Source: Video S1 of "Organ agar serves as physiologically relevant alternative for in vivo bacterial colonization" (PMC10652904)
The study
The authors make agar from homogenized mouse organs or human urine, use it to screen an ordered transposon library of the urinary tract pathogen Proteus mirabilis (strain HI4320), and rebuild selected mutants to test their growth, swarming motility (flagella-dependent group movement over a surface) and fitness in mice.

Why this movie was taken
It is part of the swarming tests of the rebuilt mutants. Three agar plates are shown side by side, labelled left to right wt (wild type), serC (mutant in phosphoserine aminotransferase) and guaA (mutant in GMP synthase). An overnight culture was spotted onto swarm agar (LB agar with 10 g/L NaCl), dried and incubated at 30°C. These are photographs of whole plates; there is no fluorescent marker, and the color is that of the agar and bacterial growth. The yellow number at lower left is taken to be hours of incubation, running from 2 to 46 over 10 frames; the exact interval is not stated. No scale bar.

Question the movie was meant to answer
How does each strain spread over the agar with time, and how do the extent and pattern of spreading compare among the three strains?

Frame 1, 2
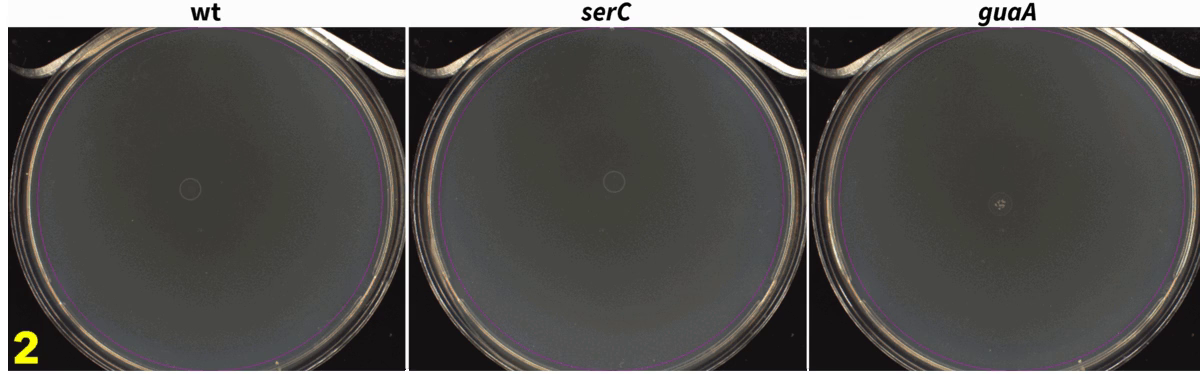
Each plate carries one *Proteus mirabilis* population, dried as a spot of overnight culture on nutrient-rich agar. From other work, short rods of this species sense the surface and raise expression of the flagellar master regulator FlhDC. Many then become long, multinucleate swarmer cells with far more flagella, which move outward as side-by-side rafts. Migration alternates with consolidation, when cells stop and divide, leaving concentric terraces [PMC6682164, PMC9478170].

The mutants test how this costly cycle depends on biosynthesis. SerC supplies serine and also acts in making the vitamin B6 cofactor pyridoxal phosphate [PMC7954711]. GuaA converts XMP to GMP, feeding RNA, DNA, GTP and the alarmone ppGpp, which affects swarm expansion in this species [PMC6682164]. LB may partly make up for either loss, so a defect could reflect slow growth, poor differentiation or weak movement.

At 2 h all three populations are still confined to their inoculation sites, with no film of cells beyond them, as expected in the lag before swarming. Each spot has a faint rim, fainter for *guaA*, probably cells deposited at the edge of the drying drop. The *guaA* spot also holds small bright clumps at its centre, which could be aggregated cells or a drying residue; they are not evidence of faster growth.

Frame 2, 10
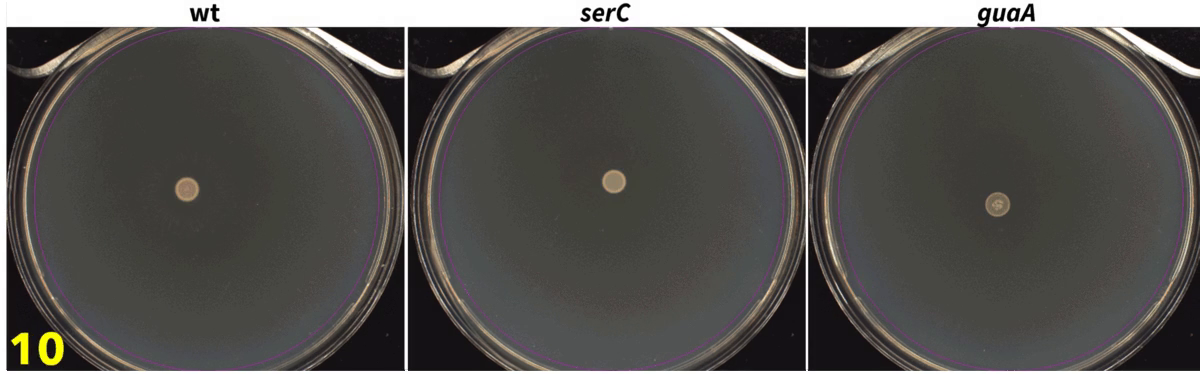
The cells in all three inocula have now multiplied, turning nearly transparent spots into visible colonies with little widening of the dense growth. Wild type and *serC* have filled their spots about equally, so serine and vitamin B6 supplied by LB, or made by other routes, probably cover the loss of SerC on this medium so far.

The *guaA* population has grown less: its colony is thinner and more see-through, with the early clumps still at its centre. Without GMP synthase, cells must salvage guanine or guanosine from the medium, and a limited supply would probably slow RNA and DNA synthesis, and thus division.

Around the wild-type colony, very faint radial streaks now mark the agar. They may be the leading rafts of a first swarm, only a thin film of cells, but they are near the limit of detection. No clear swarm front is visible around either mutant, so a motility difference cannot yet be separated from a growth difference.

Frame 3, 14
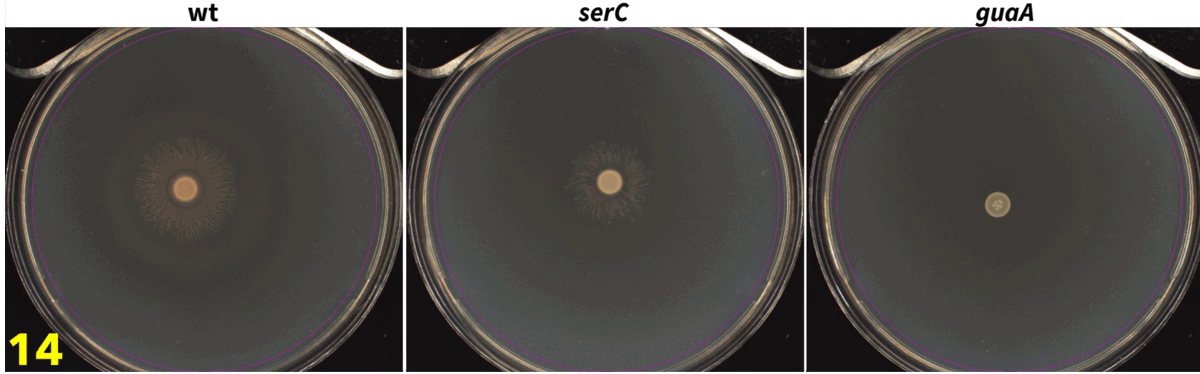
The wild-type population has consolidated its first swarm: a thin film of cells has become a clear terrace with a feathery outer edge, up to about four times the radius of the central colony. This fringe lies about where the faint streaks were at 10 h, which supports reading them as early rafts. Much of the change is therefore probably swarmers shortening and dividing in place. A very faint film beyond, ending near six colony radii, suggests that a second swarm is already out.

The *serC* cells have also swarmed, so they can differentiate and move as rafts. Their terrace is smaller, at about three colony radii, and sparser and more ragged, although the central colony is at least as dense as wild type. No second film is detectable around it. They probably started later or sent out fewer swarmers.

The *guaA* colony has thickened slightly but launched no visible swarm. Its cells are still growing, so poor guanine supply may keep them below the density or nucleotide levels needed for swarming; delay remains possible.

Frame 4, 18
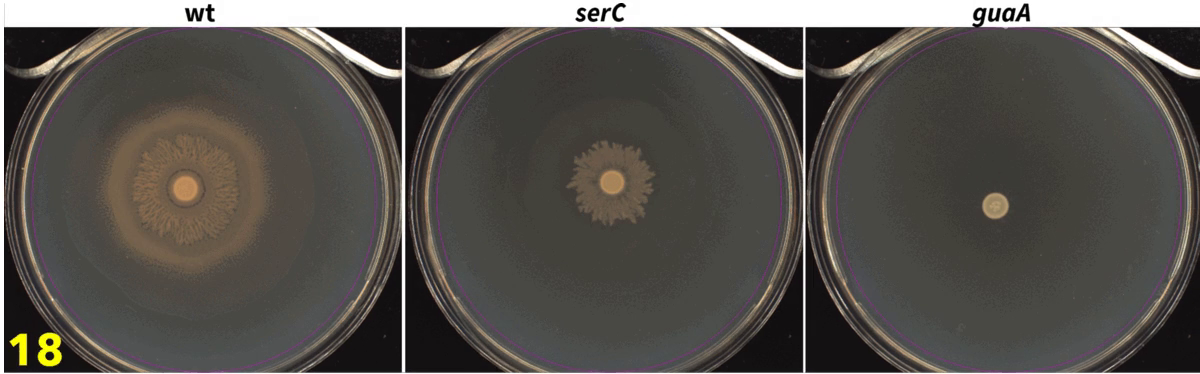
The wild-type population has completed a second swarm cycle. A broad, dense terrace now surrounds the first, out to just over six times the central colony's radius. Its outer edge nearly matches the faint film at 14 h, which was therefore probably a migrating swarm, now thickened as its cells shortened and divided. Meanwhile the first terrace grew denser but hardly wider, as expected of consolidated cells. Its branched texture contrasts with the smoother second ring, perhaps because later rafts were denser or better wetted. A thin film with a fine, sharp edge already extends to almost ten colony radii, probably the third swarm.

The *serC* cells have mainly filled in their first terrace, turning sparse streaks into continuous, lobed growth with little advance. They multiply well there, so their lag is probably in differentiation or migration rather than division. A barely visible halo outside, to six or seven colony radii, could be their next swarm.

The *guaA* colony has become about as opaque as the others without any visible spread, so its cells still grow but have not yet swarmed, weakening low density as the sole explanation.

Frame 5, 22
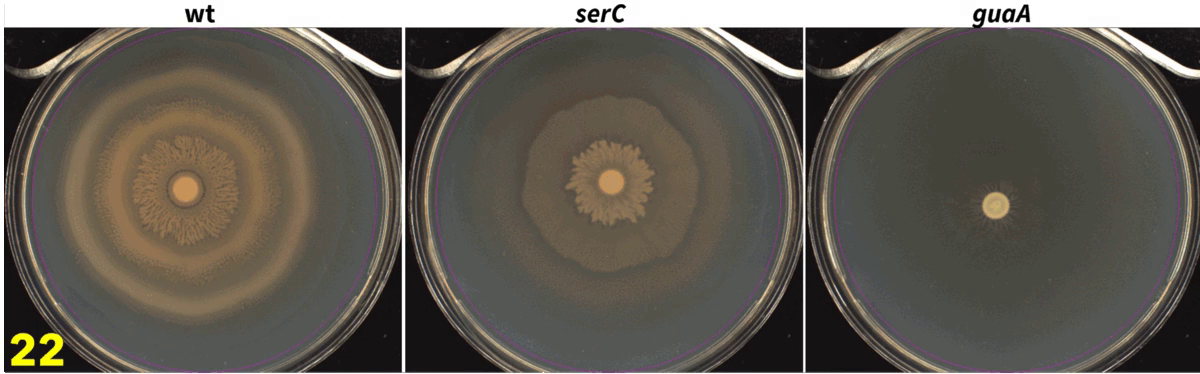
The *serC* cells have completed a second swarm cycle: a smooth, thin terrace now reaches nearly seven times the central colony's radius, slightly beyond where the wild-type second terrace lay at 18 h. Its edge roughly matches the barely visible halo at 18 h, so that halo was probably a migrating film whose swarmers have since shortened and divided. A diffuse zone beyond is probably a third swarm. The mutant therefore trails by roughly one cycle, which points to a late or weak first swarm rather than an inability to move.

The wild-type cells have added a third terrace, to about nine and a half colony radii, where the sharp-edged film lay. A faint arc near twelve radii is probably the front of a fourth swarm. The inner terraces stay in place, as expected of consolidated cells.

The *guaA* colony is denser, and short radial streaks now fringe it, reaching about twice its radius. If these are rafts, its first swarm is just leaving the colony, and salvaged guanine may support swarming after a severe delay. Wild type's first faint streaks at 10 h already reached much farther from the colony.

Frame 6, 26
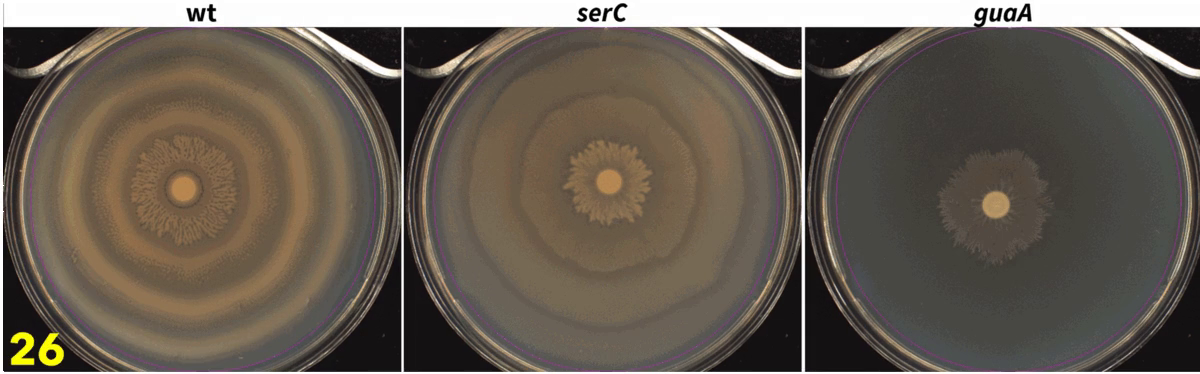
The *guaA* population has launched its first full swarm, so cells without GMP synthase can differentiate and migrate. A thin, feathery terrace now reaches about four times the central colony's radius, close to wild type at 14 h but roughly 12 h later. This supports reading the 22 h streaks as early rafts. Guanine salvaged from the medium probably sustains nucleotide supply, but slowly. No second film is detectable beyond it, whereas wild type already had one at the same stage.

The *serC* swarm has nearly caught up with wild type in reach. Its third terrace extends to almost eleven colony radii, with a thinner, probably fourth, film beyond it near the plate margin. It is still one terrace behind in count, but its later terraces are broader and smoother than wild type's, so longer steps have made up the distance: the main defect was in the first swarm.

Wild-type cells have added a fourth terrace, to almost thirteen colony radii, while thickening the earlier ones in place. The plate wall will soon limit comparison of these two strains.

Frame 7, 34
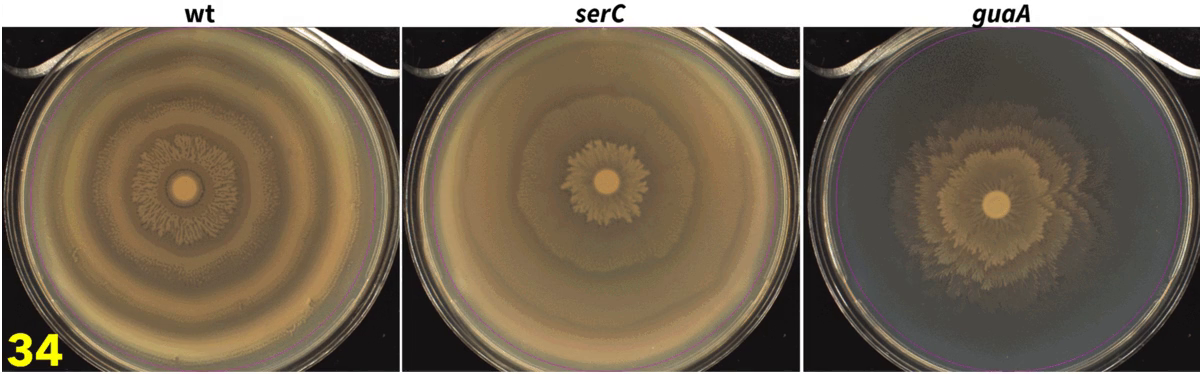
The wild-type and *serC* populations have now colonised the whole agar surface, so the plate wall, not motility, limits both. Cells form a continuous film up to the wall, and the growth has thickened markedly behind it. On the *serC* plate a dense outer band begins just beyond the third terrace, where the thin fourth film lay at 26 h, so those swarmers have probably stopped and divided on little-used nutrients. Wild type keeps its crisp bull's-eye. The *serC* third-terrace boundary has lost contrast but survives as a faint line, so later growth is probably masking it rather than the cycle having failed.

The *guaA* cells have swarmed twice more in these 8 h. A second terrace reaches about six colony radii and a thinner, overlapping third front about eight, while the first terrace thickened in place; the earlier film was therefore viable and dividing. Two advances in 8 h suggest a cycle about as long as wild type's, but each gained only about two colony radii, against about three for wild type. The new growth has ragged, overlapping fans, so some rafts probably advance farther than others, perhaps where more guanine is salvaged or the agar is better wetted.

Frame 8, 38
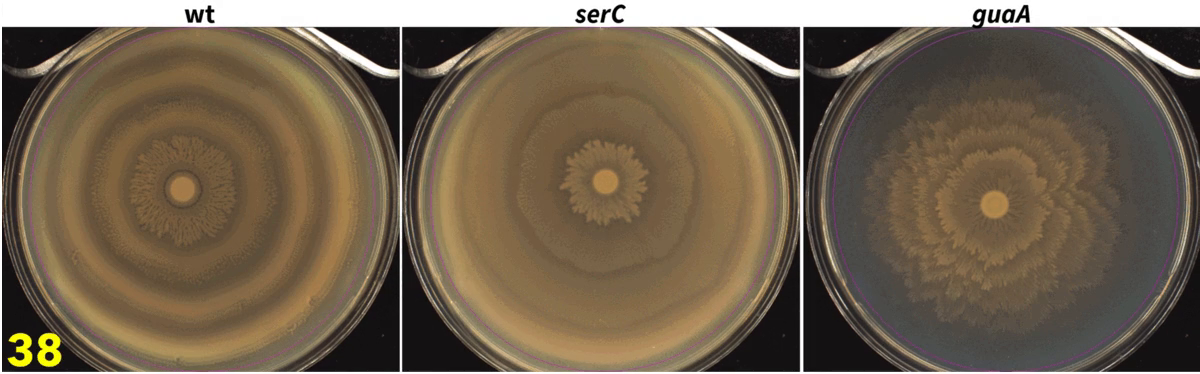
The *guaA* cells are still alternating migration with consolidation. Their fourth, faint fringe reaches almost ten times the central colony's radius, while the thin outer fans of 34 h have become dense, scalloped growth almost in place, as expected if arriving swarmers shorten and divide. The earlier terraces hold their edges, so the colony expands from its margin.

One new front in 4 h supports a cycle not much longer than wild type's, with each cycle carrying the cells a shorter distance, about two-thirds as far. Limited guanine could restrict how many swarmers form or how long they keep moving. Lobes meeting at clefts suggest that sectors advance semi-independently rather than as one even front.

Wild type and *serC* barely change, having no free agar left; their terraces persist as a record of past cycles. The *guaA* cells still have uncolonised agar ahead.

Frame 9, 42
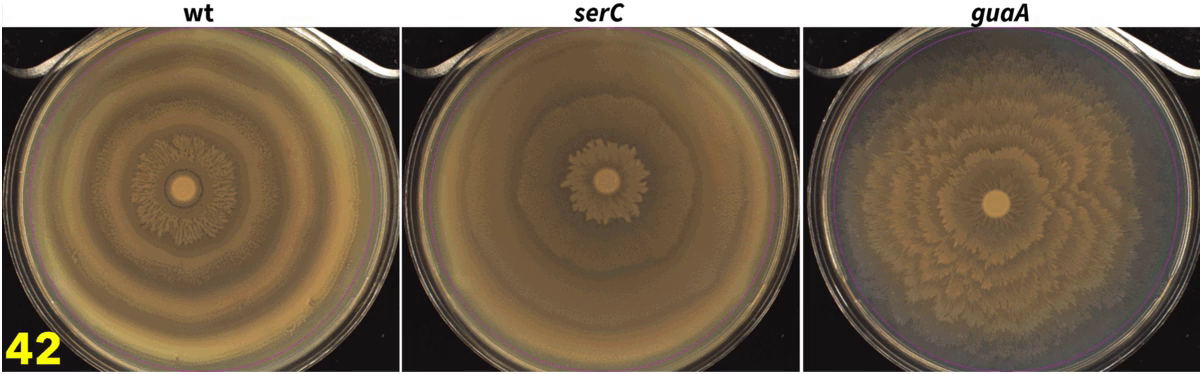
The *guaA* cells have completed another migration and consolidation cycle. The faint fringe of 38 h is now dense, scalloped growth with its edge almost in place, about ten times the central colony's radius, so arriving cells have probably shortened and divided there. A faint, mottled film beyond it, to about twelve radii and approaching the plate margin, is probably the next swarm. Inner terraces hold their positions, so the mutant still expands only from its edge. Its continued cycling argues that guanine salvage remains sufficient for division and differentiation, even this far from the inoculum and late in incubation.

The *serC* cells have nowhere left to spread, and the boundary of their third terrace is still legible about eleven radii from the centre, where it lay at 26 h. Their lawn and central colony look darker by similar amounts, while wild type does not, which is more likely lighting of that plate than a loss of cells. Wild type keeps its rings without spreading.

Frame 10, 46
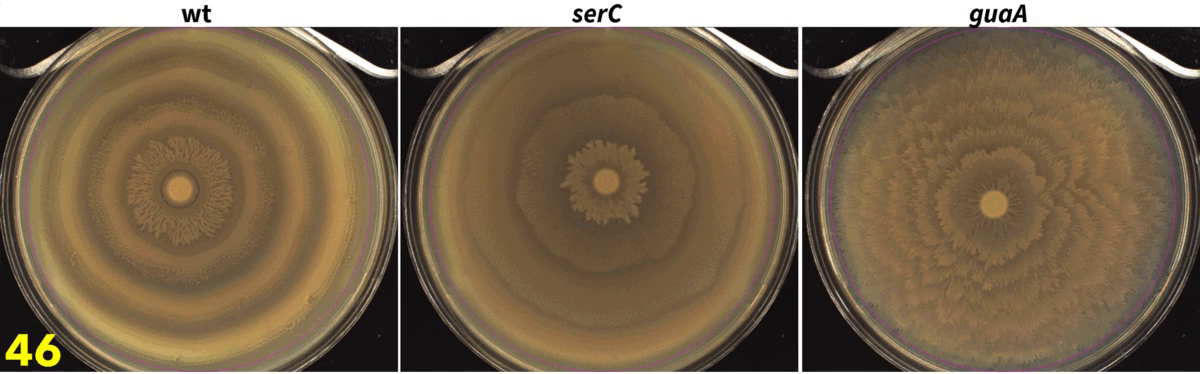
The *guaA* cells have now carried their swarm almost to the plate wall. The mottled film of 42 h has become substantial growth with a feathery edge about thirteen times the central colony's radius, leaving only a thin, sparsely covered rim. This supports reading that film as a migrating swarm whose cells have since probably shortened and divided. Behind it, the inner terraces stay in place while growth partly fills the clefts between the outer lobes.

Wild type reached this distance by about 26 h, so *guaA* trails by some 20 h, up from about 12 h at its first terrace. The mutant therefore both starts late and expands more slowly, through shorter steps at a similar tempo. This is consistent with guanine salvage limiting growth and swarmer production, though the plates cannot separate the two.

Wild type and *serC* do not visibly spread or change pattern, being confined by the wall. The *serC* defect remains mainly a weak first swarm and altered terraces, probably because LB meets most of its needs; *guaA* is severely delayed but still motile.

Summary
*Proteus mirabilis* populations spread by alternating migration, in which elongated swarmers move outward as rafts, with consolidation, in which cells stop and divide. This cell behaviour is known from other work; the plates show its product, terraces that thicken in place while new films appear beyond them.

All three populations stayed within their inocula at 2 h and multiplied there by 10 h, when wild type already showed a faint first film. Wild type formed its first terrace by 14 h, added roughly one per 4 h, and neared the plate wall by 26 h. The *serC* cells made a smaller, sparser first terrace at 14 h, then nearly caught up in reach by 26 h through wider terraces, though one behind in count; both lawns filled the agar by 34 h. The *guaA* colony grew thinly at first, showed short streaks at 22 h and a clear swarm only at 26 h. It then added about one scalloped terrace per 4 h, each advancing about two-thirds as far as wild type's, almost reaching the wall at 46 h. LB probably supplies enough serine, vitamin B6 and guanine to support swarming, guanine least adequately.

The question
The movie answers this clearly for these plates. Wild type spreads earliest, in regular concentric terraces (14 to 26 h). The *serC* mutant has a weak first swarm (14 h) but nearly equal reach by 26 h, with broader terraces whose outer boundaries later lose contrast. The *guaA* mutant is severely delayed, not immotile: it has no visible swarm at 14 or 18 h, a first terrace at 26 h, two more by 34 h, and ragged, lobed expansion to 46 h. Scoring before about 22 h would call it non-swarming; after 34 h, the wall hides any difference between the other two. The movie answers only partly why: one plate per strain, without cell counts or complementation, cannot separate growth from differentiation or movement.

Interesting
1. The *serC* mutant's second and third terraces are wider than wild type's, by about a third, despite its poor first swarm. Its swarmers may migrate longer before consolidating, or move faster. I am fairly confident of the pattern, not the cause. Frequent time-lapse of the front, with cell-length measurements and added serine or pyridoxine, would test this.

2. The *guaA* mutant keeps roughly wild type's tempo but takes shorter steps, and its front breaks into lobes separated by clefts, which persist inside the colony as it expands. Too few swarmers, uneven differentiation, altered ppGpp or patchy surface polysaccharide, which this species needs to swarm [PMC12153312], could contribute; suppressor mutants are possible, though spread around the whole edge makes a single one unlikely. Photographs 4 to 8 h apart limit the tempo estimate, and confidence in any cause is low. Guanine or guanosine supplementation, complementation, and respotting and sequencing edge cells would distinguish these.

3. In wild type and *serC*, the first terrace is branched or lobed but later ones are smoother. Early rafts may be sparse or move over poorly wetted agar. The pattern is clear, the explanation tentative. Varying inoculum density or agar wetness, with microscopy of the front, would test it.

